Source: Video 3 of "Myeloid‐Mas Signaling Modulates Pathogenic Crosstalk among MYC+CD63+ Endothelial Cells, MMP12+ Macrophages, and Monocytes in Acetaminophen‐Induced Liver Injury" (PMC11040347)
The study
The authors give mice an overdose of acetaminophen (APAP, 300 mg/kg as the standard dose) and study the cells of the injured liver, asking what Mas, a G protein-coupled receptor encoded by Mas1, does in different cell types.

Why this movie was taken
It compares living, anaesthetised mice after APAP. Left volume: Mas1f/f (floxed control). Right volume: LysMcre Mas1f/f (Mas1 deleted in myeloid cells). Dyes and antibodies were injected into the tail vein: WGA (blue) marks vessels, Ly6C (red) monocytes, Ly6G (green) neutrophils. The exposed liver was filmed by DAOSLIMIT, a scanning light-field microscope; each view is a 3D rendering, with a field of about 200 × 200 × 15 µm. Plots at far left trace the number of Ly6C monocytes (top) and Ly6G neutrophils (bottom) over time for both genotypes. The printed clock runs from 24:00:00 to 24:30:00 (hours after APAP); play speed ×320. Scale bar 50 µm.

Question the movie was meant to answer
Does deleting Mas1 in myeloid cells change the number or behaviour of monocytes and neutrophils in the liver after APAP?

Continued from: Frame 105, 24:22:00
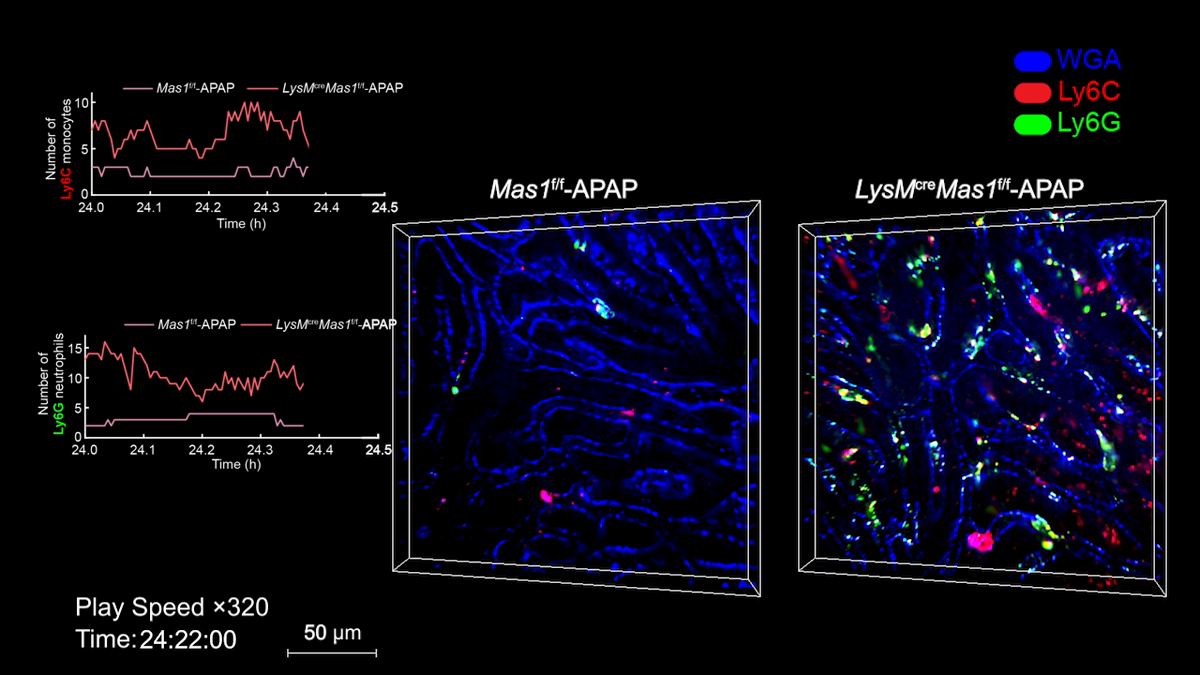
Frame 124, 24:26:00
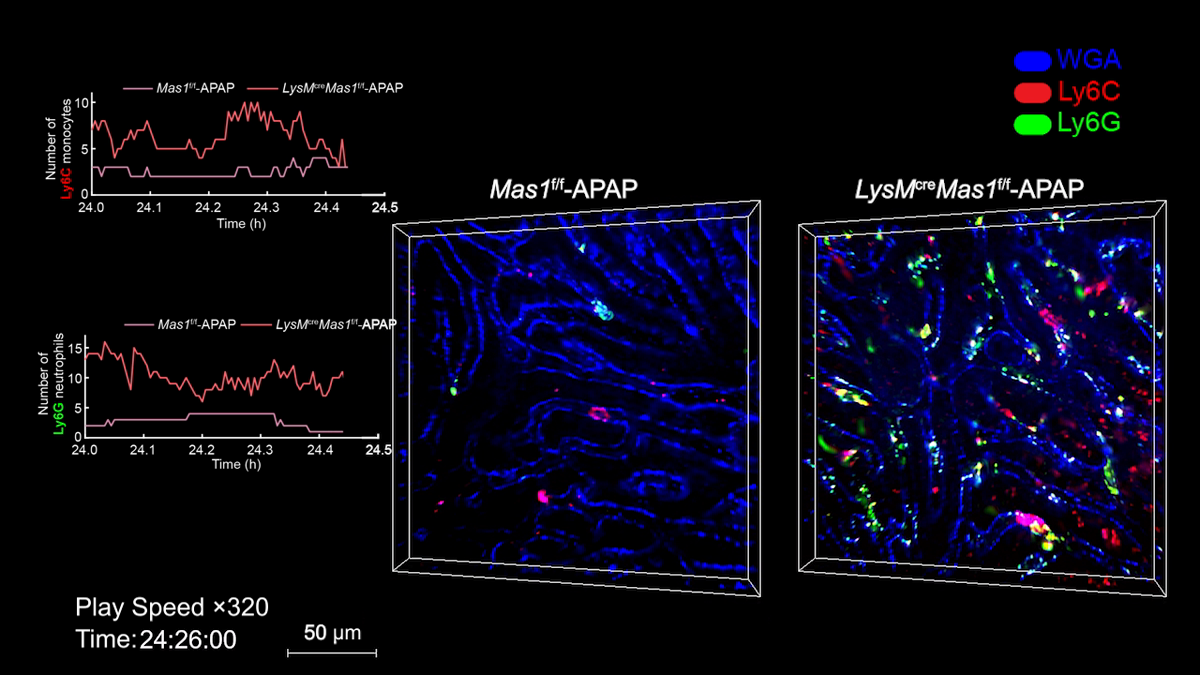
A knockout monocyte crawls along a sinusoid until it meets resident neutrophils. The rounded lower Ly6C cell elongates and follows the curved wall for about 29 µm, near 7 µm/min, then presses against the Ly6G cluster that was ahead of it. Their signals partly overlap by 24:26:00, but contact, stacking in depth and uptake of neutrophil material cannot be separated. The recently arrived WGA-positive neutrophil also creeps roughly 10–15 µm and narrows, so it too is crawling.

Other monocytes visit only briefly. In the control, a Ly6C cell appears below the lower monocyte by 24:22:40, moves about 13 µm in 80 seconds, near 10 µm/min, then vanishes whole between one time point and the next, probably by detaching into blood. In the knockout mid-field, a Ly6C cell instead crawls down the sinusoid by which the earlier crescent had left, lingers beside Ly6G-positive beads, then withdraws up the same path, fading gradually. It is probably moving in and out of the imaged depth, and could be the same monocyte returning.

The control's upper monocyte may not have left after all: a ring-shaped Ly6C cell re-emerges about 14 µm back along its path, though a newcomer is possible.

Knockout Ly6C counts fall to about 3, matching the control, although several Ly6C bodies remain visible; Ly6G stays near 11 against 1.

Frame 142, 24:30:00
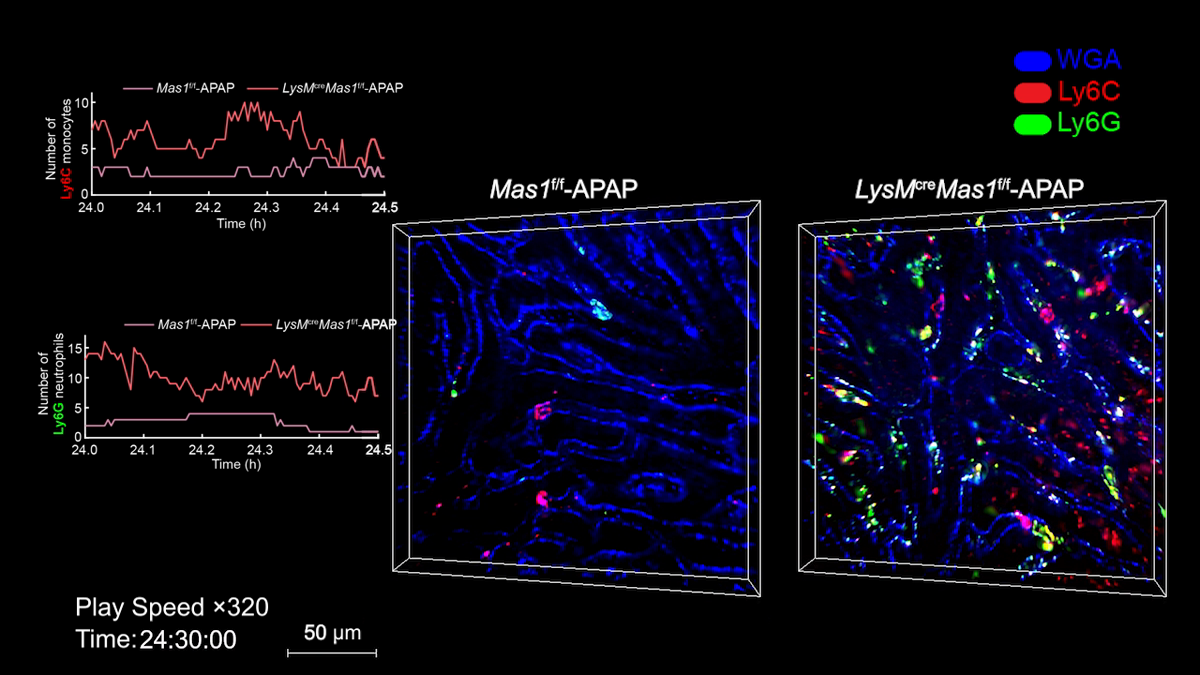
The control's ring-shaped monocyte crawls steadily back along the sinusoid that the upper monocyte had followed outward, covering about 31 µm at nearly 8 µm/min while its neighbour holds still. If it is the same cell, it has reversed; such hairpin turns are known in patrolling monocytes elsewhere (PMC5742122). It flattens, compacts and reopens as it goes, then becomes lobed where the vessel bends, probably renewing its adhesions as it turns. Moving and paused monocytes thus coexist in one liver.

In the knockout, a ring-shaped Ly6C cell emerges from about 24:27:40 beneath a resident neutrophil, slides round it and crawls up the adjoining sinusoid, about 25 µm in 140 seconds or near 11 µm/min. The neutrophil stays, so meeting one need not stop a monocyte. The monocyte pressed against the lower Ly6G cluster loses much of its visible Ly6C area and pulls partly apart from it. The cluster persists, so uptake of whole neutrophils now looks unlikely; the monocyte may be contracting or slipping deeper.

Final counts are about 4 against 2 for Ly6C and 7 against 1 for Ly6G, though several control Ly6G bodies remain visible. The lasting neutrophil excess fits myeloid Mas limiting accumulation, with crawling preserved without it, but one field per genotype cannot establish the cause.

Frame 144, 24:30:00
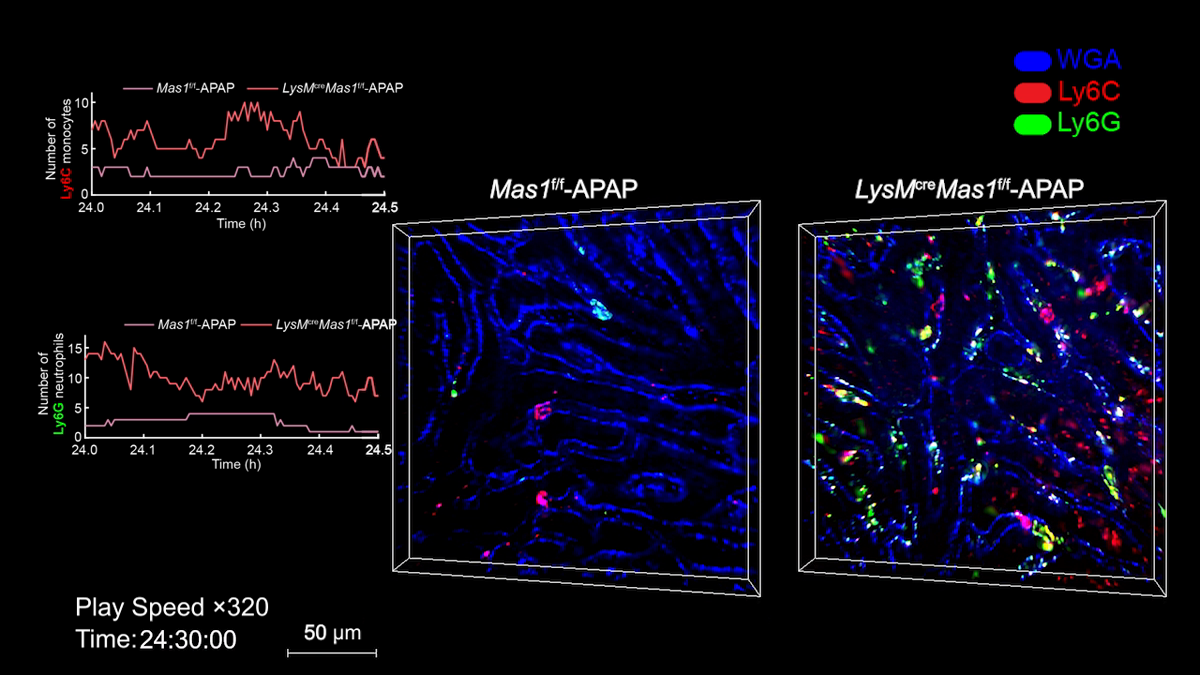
Neither liver changes here, because the clock stays at 24:30:00 and the movie is holding its final image. The stillness therefore says nothing about monocytes or neutrophils having stopped moving.

Read over the whole half hour, the plots support the neutrophil difference more firmly than the monocyte one. The knockout's Ly6G count stays above the control's throughout, whereas its Ly6C count peaks near 10 around 24.27 h, then falls and briefly meets the control's before ending at about 4 against 2. Myeloid Mas loss thus goes with a sustained neutrophil excess and a more variable monocyte excess in these fields. Because the excess was already present at 24 hours, most of whatever caused it happened before filming, probably through altered recruitment, retention or clearance, which this window cannot separate.

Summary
After APAP, injured liver recruits neutrophils and then monocytes through its sinusoids. At 24:00:00 the Mas1-deleted liver already held many Ly6G bodies and more Ly6C cells than the control. Its neutrophils mostly held their places, but one slid into a lower sinusoid at 24:12:40 and arrested, and another appeared in mid-field at 24:14:00, crawled about 14 µm and was gone after 24:17:00. In that same 20-second step a similar cell appeared about 70 µm away, perhaps the same neutrophil carried downstream, so retention and turnover coexist. The control also gained a Ly6G/WGA-positive body, which brightened in place from about 24:05 to 24:13 and stayed.

Monocytes crawled in both livers at about 3–8 µm/min, with faster runs of 10–16 µm/min and pauses, probably by integrin adhesion to endothelium. In the control, the upper cell crawled until about 24:20 and nearly vanished; a ring-shaped cell then crawled back along the same sinusoid. Another control Ly6C cell passed within a single time point at 24:20:40. In the knockout, a monocyte followed the lower edge, met a neutrophil cluster by 24:26:00 and partly separated by 24:30:00, while another slid past a resident neutrophil. Sinusoid outlines persisted in both livers.

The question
Partly. Neutrophils are more numerous in the Mas1-deleted field throughout: the plots read about 14 against 2 at the start and 7 against 1 at 24:30:00, and the frames at 24:00:00, 24:15:00 and 24:30:00 agree. The exact ratio is unreliable, because specks may be counted and the final control count of 1 misses visible Ly6G bodies. Monocyte numbers are usually higher too, peaking near 10 against 3 around 24:16, but the curves briefly meet near 24:26. Crawling continues without myeloid Mas, and brief visits occur in both livers, with too few cells to show a change in behaviour. One field per genotype, with the excess present before filming, cannot establish cause or mechanism.

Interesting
Small Ly6C specks accumulate in the knockout's lower right parenchyma and sinusoids, from about 20 to 37, mostly after 24:16, while the control shows no such rise. They could be monocyte fragments, or antibody taken up by Kupffer cells or bound to endothelium, which can itself carry Ly6C (PMC8744623). I am fairly sure of the increase, unsure of its source; isotype controls with F4/80 and endothelial labels would test it.

Ly6G/WGA specks line knockout sinusoids like beads and are much rarer in the control. They might be neutrophil fragments, extracellular traps or captured antibody. The pattern is clear, its identity is not; staining for DNA, citrullinated histone and Kupffer cells, plus neutrophil depletion, would separate these.

Knockout monocytes repeatedly meet neutrophils: one stopped against a cluster and partly separated, another slid past. This could be signalling, sampling of neutrophil material or chance obstruction. Monocytes are known to promote neutrophil activity in this injury, and their macrophage descendants neutrophil clearance (PMC5451509), but these few encounters show neither. Deeper imaging with genetically labelled cells, many tracked contacts compared with chance, and a phagocytosis reporter would test it.

